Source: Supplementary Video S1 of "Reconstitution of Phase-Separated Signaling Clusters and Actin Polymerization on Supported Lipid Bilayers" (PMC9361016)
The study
The authors give protocols for rebuilding membrane signalling systems from purified proteins on fluid supported lipid bilayers, and for imaging and quantifying them. There are no cells. The intracellular domain of nephrin, a transmembrane adhesion molecule, is attached by a His8 tag to nickel-bearing lipids, and its binding partners Nck and N-WASP are added in solution.

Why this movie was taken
It shows the basic three-component system, without actin. The figure it accompanies used 10 nM His8-nephrin (15% labelled with Alexa405), 2 µM Nck (15% labelled with Alexa647) and 1 µM N-WASP (no label mentioned). Imaging is by TIRF, which sees only a thin layer at the membrane (penetration depth 110 nm). Panels: left, nephrin-405 in grey; middle, NCK-647 in grey; right, merge (colours not specified). 43 frames; the clock runs from 0 to 1260 sec, about 30 s per frame. The exact delay between protein addition and 0 sec is not stated. The stack was computationally stabilised. Scale bar 4 µm.

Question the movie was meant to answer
How are nephrin and Nck distributed on the membrane after Nck and N-WASP are added, and does this change over time?

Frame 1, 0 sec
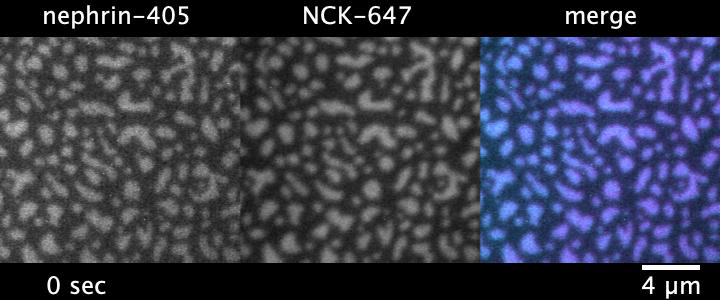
Nephrin's intracellular tail, held by its His tag on nickel lipids, can diffuse in two dimensions, so the bilayer stands in for the inner face of a plasma membrane. From other work, phosphorylated tyrosines on nephrin bind the SH2 domain of Nck, and Nck's three SH3 domains bind proline-rich motifs in N-WASP. Because each partner has several binding sites, they can crosslink into a network that separates from the surrounding membrane as a protein-rich, two-dimensional condensate. The movie asks whether nephrin and Nck become concentrated together, and whether the resulting domains then stay put or reorganise, with no actin to push or pull them.

Assembly is already well advanced at clock 0. Nephrin is concentrated in many separate domains, from submicron spots to bent strips a few micrometres long, and Nck occupies the same domains with matching outlines, as expected if Nck is recruited by nephrin. Weaker nephrin signal between them probably includes unclustered molecules. N-WASP is not visible here, so its presence in the domains is inferred. The elongated, hooked and nearly ring-shaped domains are not at minimum perimeter: if the condensates are fluid, line tension should round them up and touching neighbours should fuse; if they are gel-like, these shapes should persist. One frame cannot distinguish these.

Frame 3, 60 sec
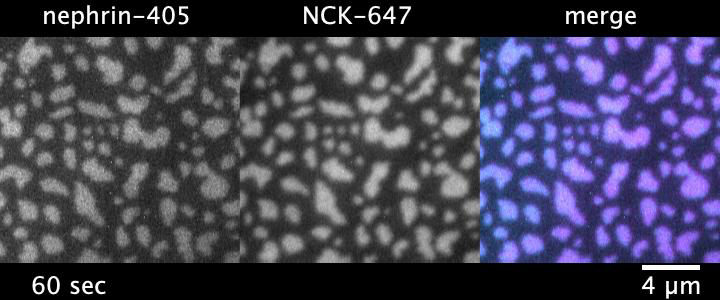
The condensates behave as slow, viscous two-dimensional fluids: over this minute they coalesce and their outlines relax, cutting their number from about 100 to about 70. The arched domain near the centre joins its neighbour by 30 s into a dumbbell that still has a waist at 60 s, so contact and fusion are quicker than rounding. The nearly closed ring fills in to a compact domain, as line tension would predict. This argues against the rigid gel considered earlier: nephrin-Nck-N-WASP bonds probably break and re-form, letting molecules rearrange while the network holds together. Remodelling is not all merging, since the branched domain thickens and then separates into two strips; rare fission is also known from other work on these clusters (PMC4238058).

The domains take up nearly the same share of the membrane as they merge, so growth here is mostly coalescence. Both proteins become denser in the domain centres, but Nck's signal above background rises by about a third and nephrin's by about a fifth, with the gap opening in the first 30 s. Nck is therefore probably still loading from solution onto nephrin already clustered.

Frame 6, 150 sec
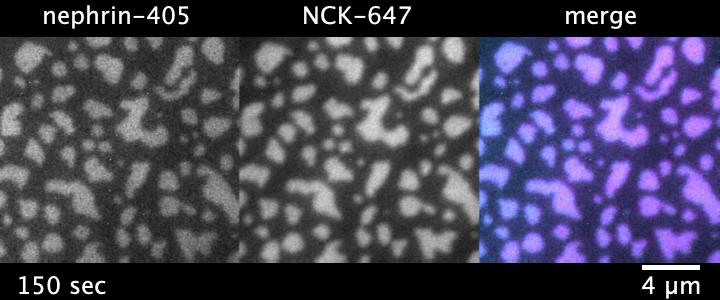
The condensates keep coarsening by coalescence, and merging now outpaces rounding, so the larger products are irregular. Two neighbours near the lower edge join by 90 s, yet their product is still lobed at 150 s. Between 120 and 150 s, the central dumbbell captures the domain above it to form a zigzag, while an oval fuses with the large wedge-shaped domain beside it. Smaller pairs relax faster: two short strips on the left form a bent rod by 120 s that is already more compact at 150 s. This size dependence fits a viscous fluid in which line tension must move more material over longer distances.

Domains that have not fused hardly travel, shifting typically only about 0.1 µm in these 90 s, so contact probably comes mainly from edges that flex and reach across narrow gaps, as in other work on these clusters (PMC4238058). The paired strips still stay separate. A few of the tiniest domains dim without touching a neighbour, in both nephrin and Nck, so some protein probably leaks away through the dilute membrane; others hold steady. Nephrin and Nck remain matched throughout, so the network merges as a unit.

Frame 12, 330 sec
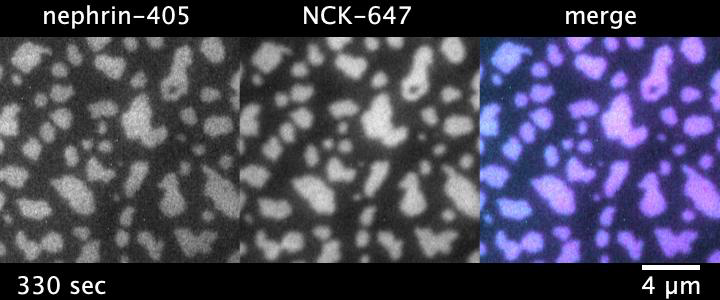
The condensates keep fusing, but their shapes relax unevenly. The paired strips finally join at one side by 180 s, so their gap only delayed fusion. The resulting hook closes by 300 s into a loop, trapping a patch of nephrin- and Nck-poor membrane that remains at 330 s. Line tension should shrink this hole, provided lipids and unclustered proteins can leave through the surrounding network.

Two round domains at lower left become a rod by 210 s, which then shortens and thickens. Another pair, at lower right, touches by 240 s and fuses by 270 s, but the product still has a waist at 330 s. Size alone does not set the pace, which qualifies my earlier viscous-scaling argument: the large bent domain fills its concave side within 30 s, whereas the lobed domain near the lower edge barely changes over three minutes. Low line tension, local pinning or stiffer crosslinking could explain this.

A second route to coarsening is now clearer. Two of the tiniest domains, one below the large upper-left domain and one to the right of the centre, fade almost to background without touching anything. Protein probably leaves their strongly curved edges and rejoins larger domains through the dilute membrane, as in Ostwald ripening. Somewhat larger small domains keep their signal.

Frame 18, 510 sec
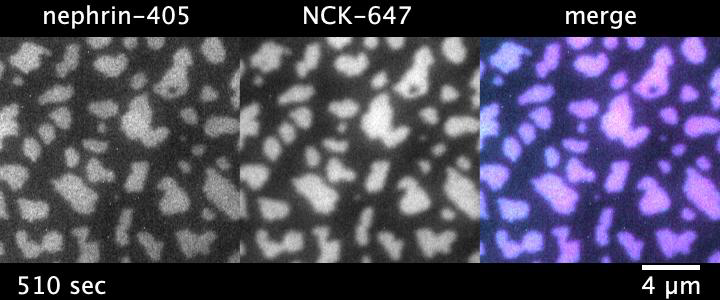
The condensates keep coarsening, now mostly by fusion of small neighbours, while many larger domains barely relax. Two pairs at upper left join by 390 s, a stacked pair near the lower edge joins by 450 s, and another small domain there docks onto its neighbour by 510 s; these products all remain elongated or necked at 510 s. The two tiny domains left of centre sit side by side until they fuse by 450 s into a bar, which goes from nearly three times as long as wide to about twice within a minute, so relaxation starts fast.

Tiny domains that find no partner are being lost. One left of and below the central domain disappears by about 420 s, and two others near it lose about half their signal in both nephrin and Nck without contact, which supports slow transfer through the dilute membrane.

Line tension is probably also closing the loop: its protein-poor hole shrinks to about half its area between 330 and 510 s, while its body spreads to one side into a triangle with a new corner. The bottle-shaped domain shortens but folds its neck into a hook, and the large central domain keeps its notch. Weak line tension, local pinning or partly stiffened crosslinks could leave such features, though none is tested.

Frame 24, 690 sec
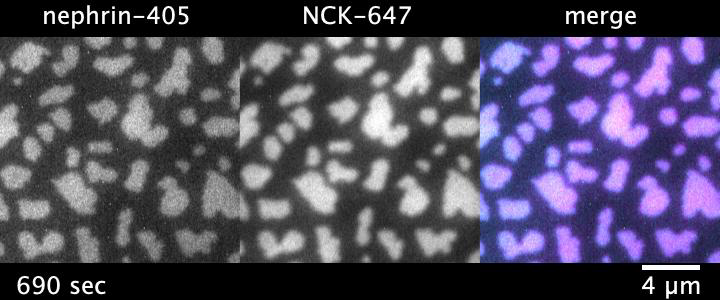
The condensates are still fluid enough to fuse and reshape, but fusion is now sparse and rounding incomplete. The oval left of the central domain contacts the tiny domain below it by 630 s through a narrow neck, then absorbs it within about 30 s, leaving only a slight point at 690 s. At the right edge, the large domain captures its small lower neighbour by 630 s, leaving a notch between them that persists.

The loop's hole keeps filling, as expected if line tension draws protein inward and trapped membrane escapes: it is barely fainter than the surrounding network by 570 s, pressed against the lower rim. That rim then opens by 630 s, so the last of the hole becomes a notch. Probably the thin rim gave way before filling was complete.

Two tiny isolated domains, one right of the central domain and one between larger domains below it, finish fading to background by about 630 and 690 s. They never touch a neighbour and both proteins go together, so dissolution into the dilute membrane now removes domains alongside fusion. Elsewhere, the row of small domains on the left stays separate, and the bottle-shaped domain keeps its hook. Unfused domains hardly travel, so encounters depend mostly on slow changes of shape.

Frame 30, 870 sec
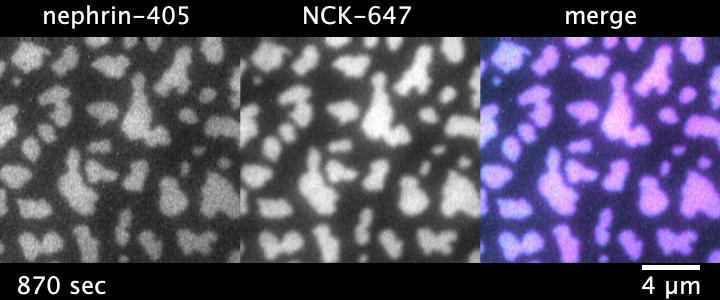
The condensates still recognise and join one another on contact, so their surface bonds remain exchangeable even as relaxation stays slow. Three small domains are captured. The top member of the left-hand row joins the strip above it by 750 s. Another small domain docks onto the large domain below it by 780 s, and the satellite above the central domain connects between 840 and 870 s. All three joins leave a bend or neck: the first is still hooked after two minutes, and the second keeps its neck for 90 s. Crossing the last gap is therefore quick, while moving protein through the merged network is slow.

Line tension is still acting. The large domain loses its side corner before docking, and the bottle-shaped domain's hook merges into a compact pear by 870 s, so that hook was slow to relax rather than permanently pinned. The central domain's lower notch persists, so resistance probably varies locally. Nephrin and Nck still match through the new necks, consistent with both being part of each bridge.

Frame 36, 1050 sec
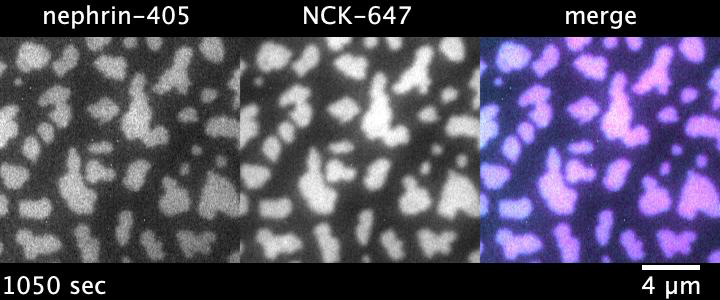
The condensates have largely run out of neighbours they can reach, so this interval is mostly internal relaxation, with no fusion between the larger domains. Line tension still pulls protein out of high-curvature features: a two-lobed domain near the lower edge becomes a smooth rod by 900 s, the upper-left domain retracts its spur by about 960 s, and the lower-left double-lobed domain partly fills its notch. The network's bonds therefore still exchange some 15 minutes in, rather than having set into a solid.

Shape change is not all rounding. The pear-shaped domain was not at an endpoint, as I implied at 870 s: its body broadens while a knob becomes distinct again. The hooked domain and the central domain's side lobe also persist. Local adhesion to the bilayer could oppose line tension in places, though uneven crosslinking remains possible.

The left-hand row still keeps its narrow gaps, so encounters are probably limiting growth. Nephrin and Nck change shape together throughout.

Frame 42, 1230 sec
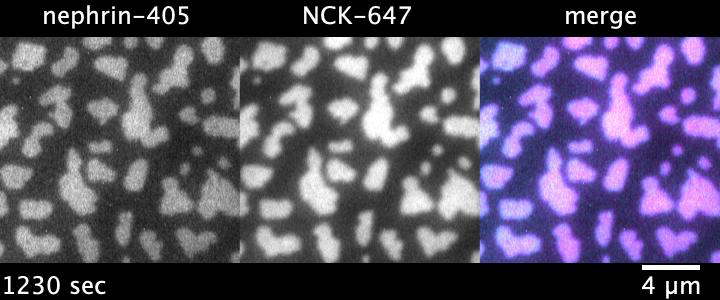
The condensates can still fuse 20 minutes into the recording, but encounters are now rare. The two small domains left in the left-hand row, apart for many minutes, join between 1170 and 1200 s into a bent rod that barely straightens by 1230 s. Their gap therefore delayed fusion rather than preventing it, which supports rare contacts as the main limit on growth. Once their edges touch, Nck and N-WASP can probably crosslink nephrin across the contact within one frame interval.

A second contact is less decisive. The pear-shaped domain, now nearly triangular, extends a corner toward the large right-edge domain, and by 1200 s a faint signal of both proteins spans the gap; it does not thicken by 1230 s. This may be a weak bridge or two edges too close to resolve.

Line tension keeps reshaping existing domains. The lobed domain beside the large domain with the docked neck becomes a compact wedge, the two-lobed oval to its right smooths into a teardrop by 1170 s, and the branched domain at upper right draws in one of its two feet. The central domain's side lobe and the hooked domain resist. The small domains that remain hardly change in size, so net transfer between domains is slow now, although in other work molecules swap between clusters and surroundings within seconds to minutes (PMC4238058).

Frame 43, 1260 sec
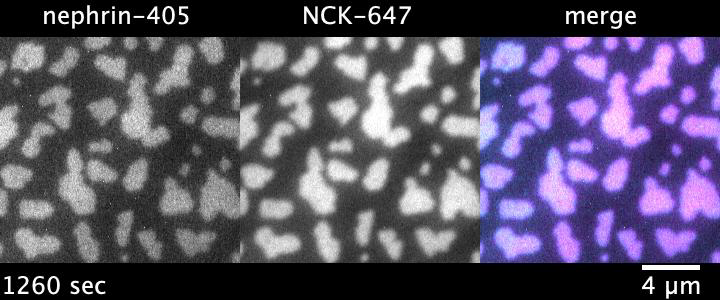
The condensates end the recording with no new fusion; instead a contact lets go. The corner that the triangular domain at lower right had pushed toward the right-edge domain pulls back, and a gap reopens in both nephrin and Nck. Touching edges therefore do not always commit: either a weak bridge broke, or the edges came close without crosslinking. The same domain's knob narrows and the oval left of the centre regains a point, changes that have come and gone before, so they are probably edge fluctuations rather than steady relaxation. The newly joined bent rod keeps its waist, and the central domain keeps its side lobe, so protein still moves slowly through fused networks.

Over 21 minutes, nephrin and Nck remained together while about 100 domains became about 35, mainly by fusion, with several of the tiniest fading away unfused. Multivalent bonds that break and re-form probably allow this without actin. The irregular shapes and remaining small domains show that the system is far from one round condensate, with rare contacts and weak or uneven relaxation probably holding it there. N-WASP's part is still inferred, because it is not shown.

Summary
Nephrin tails diffuse along the bilayer. From other work, their phosphotyrosines bind Nck's SH2 domain, and Nck's SH3 domains bind N-WASP, so these many-sited partners can crosslink into a two-dimensional condensate (PMC4238058). Assembly was already advanced at 0 sec, with about 100 small, often elongated domains rich in both nephrin and Nck. Most coarsening came early: coalescence left about 54 domains by 150 sec, and both proteins had become denser within them. Fusion then became sparse, leaving about 35 at the end. A loop formed by 300 sec, its hole mostly filled, and its rim opened by 630 sec; three small domains were captured between 690 and 870 sec, and the last pair in the left-hand row joined between 1170 and 1200 sec. Several of the tiniest domains faded without contact by 690 sec. A near-contact at 1200 sec pulled apart by 1260 sec. Bonds that break and re-form, with line tension as the drive, probably explain this without actin. Unfused domains hardly travelled, so rare contacts and slow relaxation kept the system far from one round condensate.

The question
Nephrin and Nck are concentrated together in discrete micrometre-scale domains with matching outlines, separated by membrane poorer in both. The distribution changes: domains fuse into fewer, larger, still irregular ones, quickly between 0 and 150 sec and slowly afterwards, while the two proteins stay matched. Their share of the membrane stays near one third, rising only slightly. The movie answers this clearly for co-clustering and coarsening; the frames at 0, 150, 690 and 1260 sec show it. It does not show how clusters first form, because they exist at 0 sec. It has no control lacking Nck or N-WASP, and N-WASP is not visible; in other work neither alone clustered nephrin, but both together did (PMC4238058). Molecular exchange is not measured directly.

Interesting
First, domains fuse yet many stay irregular, such as the central domain with its side lobe from 690 to 1260 sec. Line tension may simply be low, as irregular shapes and fluctuating edges suggested in other work (PMC4238058); alternatively crosslinks stiffen with age or domains are pinned. The persistence is clear, the cause uncertain. Edge-fluctuation spectra, and FRAP of nephrin, Nck and lipid at early and late times, would separate these.

Second, the ratio of Nck to nephrin signal in domain centres rises in the first 30 sec and then stays nearly constant, while both keep brightening. Nck may finish loading early, after which the condensate keeps a set composition as it grows denser. I am moderately unsure, because domains are small at first and display scaling is unknown. Calibrated intensities from before protein addition, and swapped dyes, would test it.

Third, the tiniest domains fade in place in both channels, while slightly larger ones last to 1260 sec. This looks like ripening through the dilute membrane: strongly curved edges lose protein faster. In cells it could set a minimum size for a lasting signalling cluster. The fading is clear, the explanation probable. Tracking many isolated domains by starting size, and photoactivated nephrin leaving one domain, would test it.

